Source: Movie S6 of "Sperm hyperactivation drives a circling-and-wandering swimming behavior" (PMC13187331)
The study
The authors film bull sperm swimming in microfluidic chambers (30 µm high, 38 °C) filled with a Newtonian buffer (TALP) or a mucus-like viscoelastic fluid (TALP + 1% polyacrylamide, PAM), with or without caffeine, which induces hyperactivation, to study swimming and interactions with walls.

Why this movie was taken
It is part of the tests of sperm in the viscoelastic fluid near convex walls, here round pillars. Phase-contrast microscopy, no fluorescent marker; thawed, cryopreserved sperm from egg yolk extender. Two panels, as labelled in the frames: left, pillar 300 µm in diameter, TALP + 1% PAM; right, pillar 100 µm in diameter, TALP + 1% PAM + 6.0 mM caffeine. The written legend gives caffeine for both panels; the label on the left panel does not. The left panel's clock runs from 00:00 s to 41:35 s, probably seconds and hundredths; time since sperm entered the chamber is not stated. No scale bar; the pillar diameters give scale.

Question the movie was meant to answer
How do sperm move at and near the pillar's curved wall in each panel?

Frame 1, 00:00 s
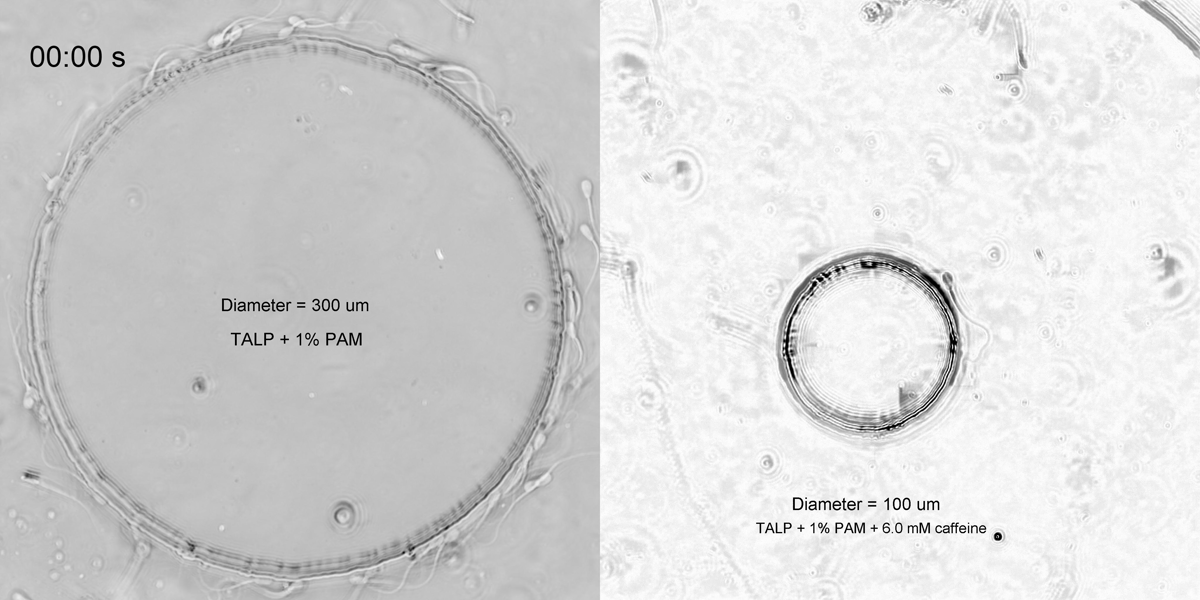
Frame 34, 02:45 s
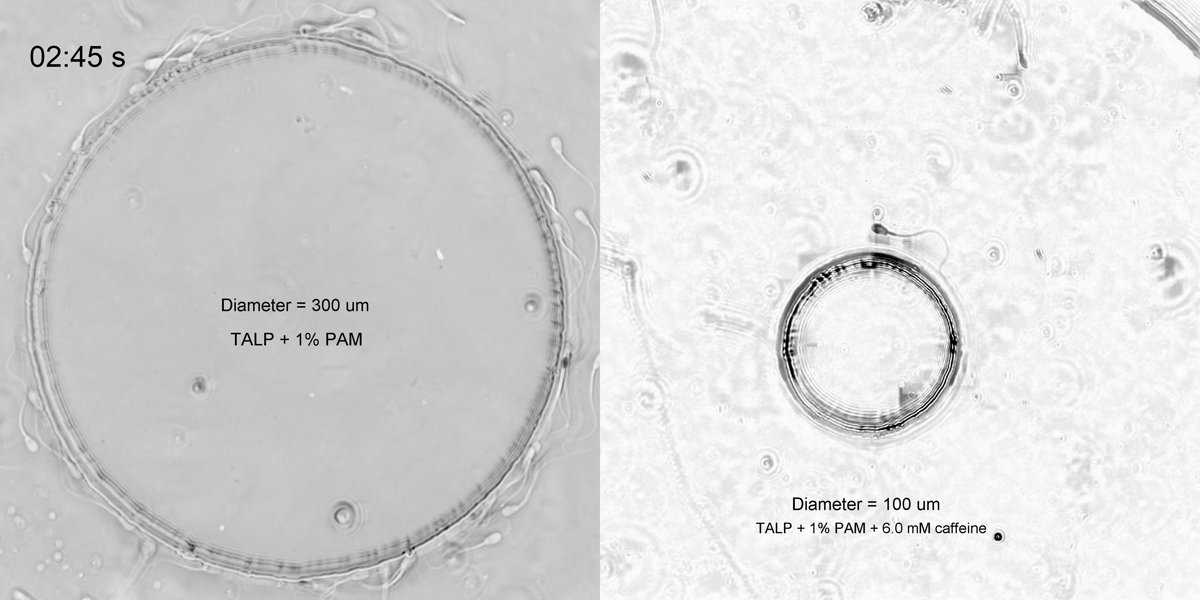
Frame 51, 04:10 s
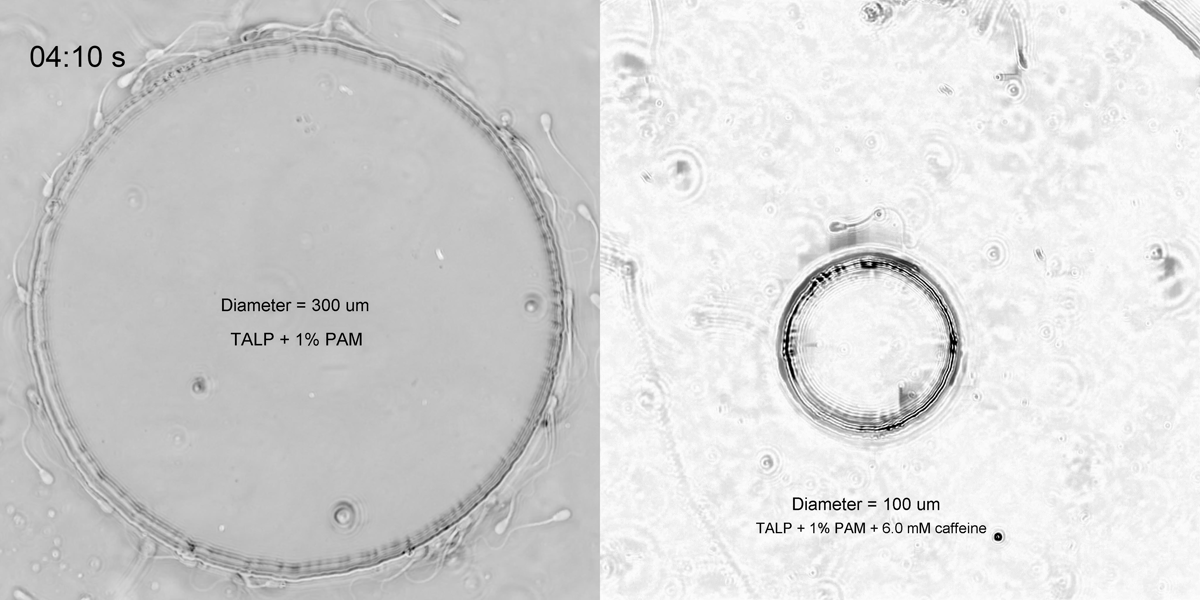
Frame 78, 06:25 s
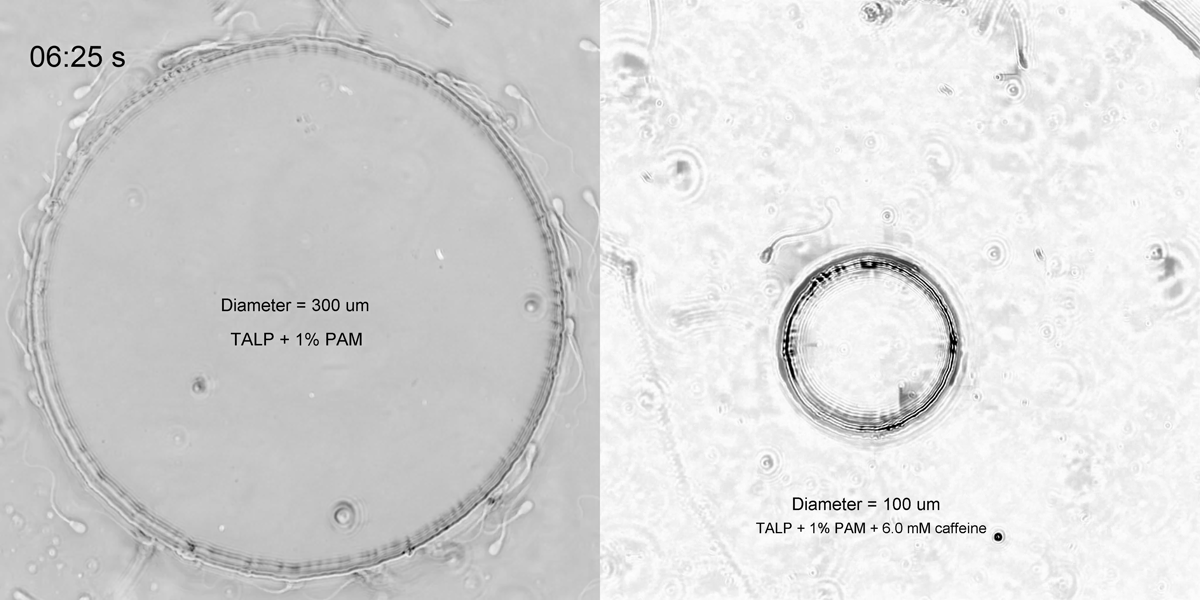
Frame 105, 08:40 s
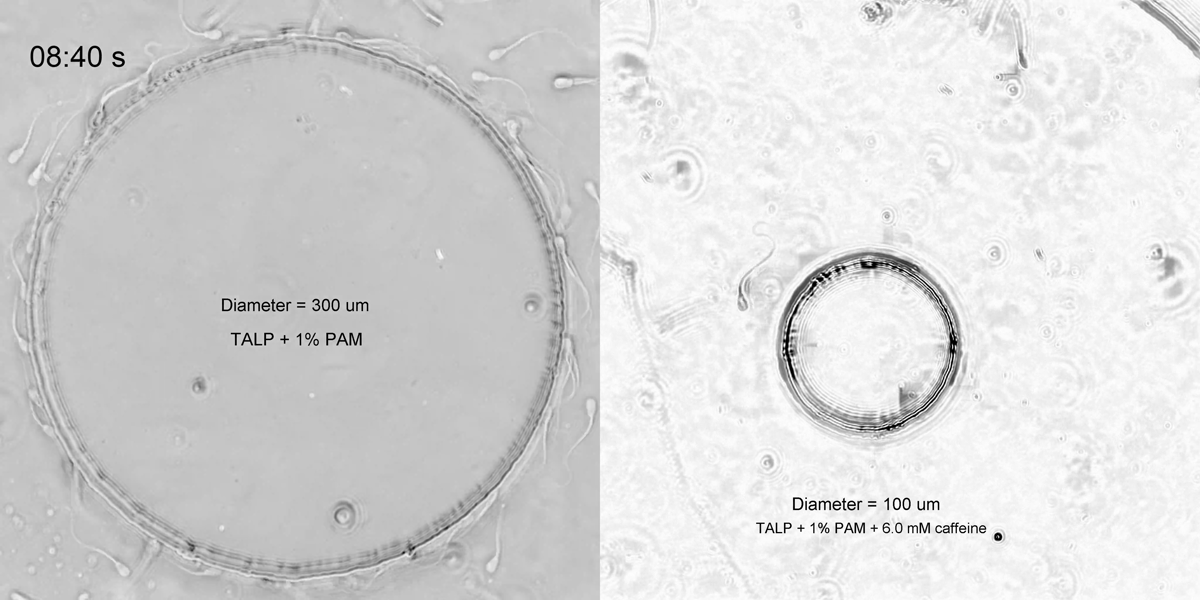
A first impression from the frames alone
The two directions of rim traffic may be two wall-following modes with different head orientation. Seen: several clockwise cells show small dark heads lying at the rim, while many counterclockwise cells show broad bright heads. Counterclockwise tracks outnumber clockwise ones roughly two to one. Known: the bull sperm head is flat, so a small dark outline can mean an edge-on view. Inference: counterclockwise cells may stay by in-plane asymmetric turning toward the pillar, whereas clockwise cells may lie with the flat face against the vertical wall and beat nearly parallel to it, so their in-plane left bias no longer carries them off. This would explain why left-turning cells do not simply empty the clockwise lane. It is an alternative to a full face-flip that reverses turning.

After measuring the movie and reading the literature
Clockwise sperm at a pillar look out of focus
In one clip of bull sperm crawling round a pillar, none of 11 scorable clockwise tracks showed a sharp bright head against 19 of 27 counterclockwise ones, which suggests, without a depth scan to prove it, that the two directions run at different heights rather than with edge-on heads.

Around the 300 um pillar, bull sperm in polymer-thickened medium crawl along the rim both ways. After correcting the flashing exposure and unwrapping the rim, automatic tracking gave 30 counterclockwise and 17 clockwise tracks, all at about 20 um/s. The first reader's two-to-one ratio holds for this clip; the paper reports 85% counterclockwise overall.

The limits come first. No depth scan exists, so height is inferred from blur. Tracks may be fragments of cells. My label-hidden scoring followed an earlier labelled look at about half the tracks. I did not measure how these cells turn in open fluid.

The heads do differ by direction, but not by darkness: the head minimum is identical (p=0.89), and strongly dark tracks are seven counterclockwise and two clockwise. Small dark heads did occur only in clockwise tracks, three of 11, which is what the first reader noticed. The larger difference is focus. Sharp, broad, bright heads were scored in 19 of 27 counterclockwise tracks and none of 11 clockwise; blurred or haloed heads in seven of 11 clockwise and no counterclockwise. A sharpness index agrees in all tracks (p=0.007) but only marginally in long ones (p=0.054). Thin, edge-like heads, the kind expected of a flat face against the wall, were three counterclockwise and no clockwise. One clockwise cell kept its dark-centred blur away from the rim. An edge-on clockwise mode is therefore not supported, though reduced radial tail motion in long clockwise tracks leaves a little room for it.

Movie S7 points the same way, on three cells. The two turning clockwise are out of focus; the steady counterclockwise cell is sharp; and the cell that reverses by rolling at the pillar goes from sharpness 0.14-0.20 to 0.30 as it becomes counterclockwise. A simple cause would be that sperm turn the same way relative to whichever face of the 30 um chamber they follow, so that those on the far face look mirrored. They would then turn towards the pillar, which the paper says is needed for trapping. Bull sperm near one surface are known to favour counterclockwise paths, 74% seen from below.

Against a strict rule, eight of 27 counterclockwise tracks were not focused-bright, five of them ring-outlined and probably off-focus. Direction and height are associated, not equivalent.

The paper explains reversal by temporary rolling and, in what I read, does not mention focus or chamber face. What is left as new is modest: a focus difference between two traffic directions in one clip, and one reversal with a change of focus. Through-focus imaging of the rim would settle it.

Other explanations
1. First reader's modes: CW cells edge-on against the wall, beating nearly parallel to it. FOR: 3/11 scorable CW tracks (3, 4, 25) have small dark heads vs 0/27 CCW, p=0.02; radial tail-motion excess is lower in CW (0.15 vs 0.98, p=0.02 in long tracks; 0.12 vs 0.92, p=0.11 in all), though raw tail motion does not differ (p=0.46 and 0.73) and the excess is lowered by more crowding ahead of CW cells. AGAINST: thin streak or fringed heads are 3 CCW (9, 10, 21), 0 CW; strongly dark tracks 7 CCW:2 CW; CW tails visibly sweep in plane in kymographs and strips; CW cell 25 keeps its dark-centred ring off the rim; in S1 broad in-focus heads are dark and edges bright, although contrast in S6 is differently focused, and a defocused rolling head in S7 frame 69 is briefly thin and dark, so a dark edge view is possible. About 0.05-0.1.
2. Face flip on the same chamber face. FOR: rolling reverses chirality in the paper; may explain the ring-outlined CCW cells. AGAINST: does not explain CW blur or the sharpening in S7. About 0.2.
3. Crowding or tracking artefact. FOR: motion ahead of CW cells is higher (7.4 vs 5.4, p=0.007), 4 of the 5 unscorable tracks are CW, tracks may be fragments. AGAINST: blurred CW heads also appear where no other cell is near (25, 33, 35). About 0.15.

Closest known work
Nearest opened: PMC4667638 (keyword passages), bull sperm within 1 um of one surface follow CCW paths in more than 74% of cases (n=170) seen from below, attributed to flagellar handedness and bend asymmetry. Same: surface-linked handedness of bull sperm. Differs: raw semen, one surface, no pillar, no comparison of two faces. PMC13187331 (opened, source): same clip, CCW excess, reversal by rolling; no focus or height. PMC8387022 (opened, keyword passages): bovine sperm in 1% PAM, infrequent rolling changes CW to CCW or back; no focal comparison in the passages returned. PMC4876399 (abstract only): bull sperm in corners, walls and bulk. What is left as new: the association of rim direction with focus in S6, and the focus change at one reversal in S7.

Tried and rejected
Darkness as a direction marker: no difference. Tail sweep as a beat-plane test: raw value no difference, excess ambiguous. Speed and track length: no difference. S2: unusable overlay. Laplacian sharpness on the crowded S6 rim: weak, marginal in long tracks. Nearest-neighbour track of the S7 reversing cell failed, so it was measured by position and frame windows; the window before the wall includes a stationary particle, so single-frame values are also given. Literature searches for floor-versus-ceiling circling returned nothing closer.

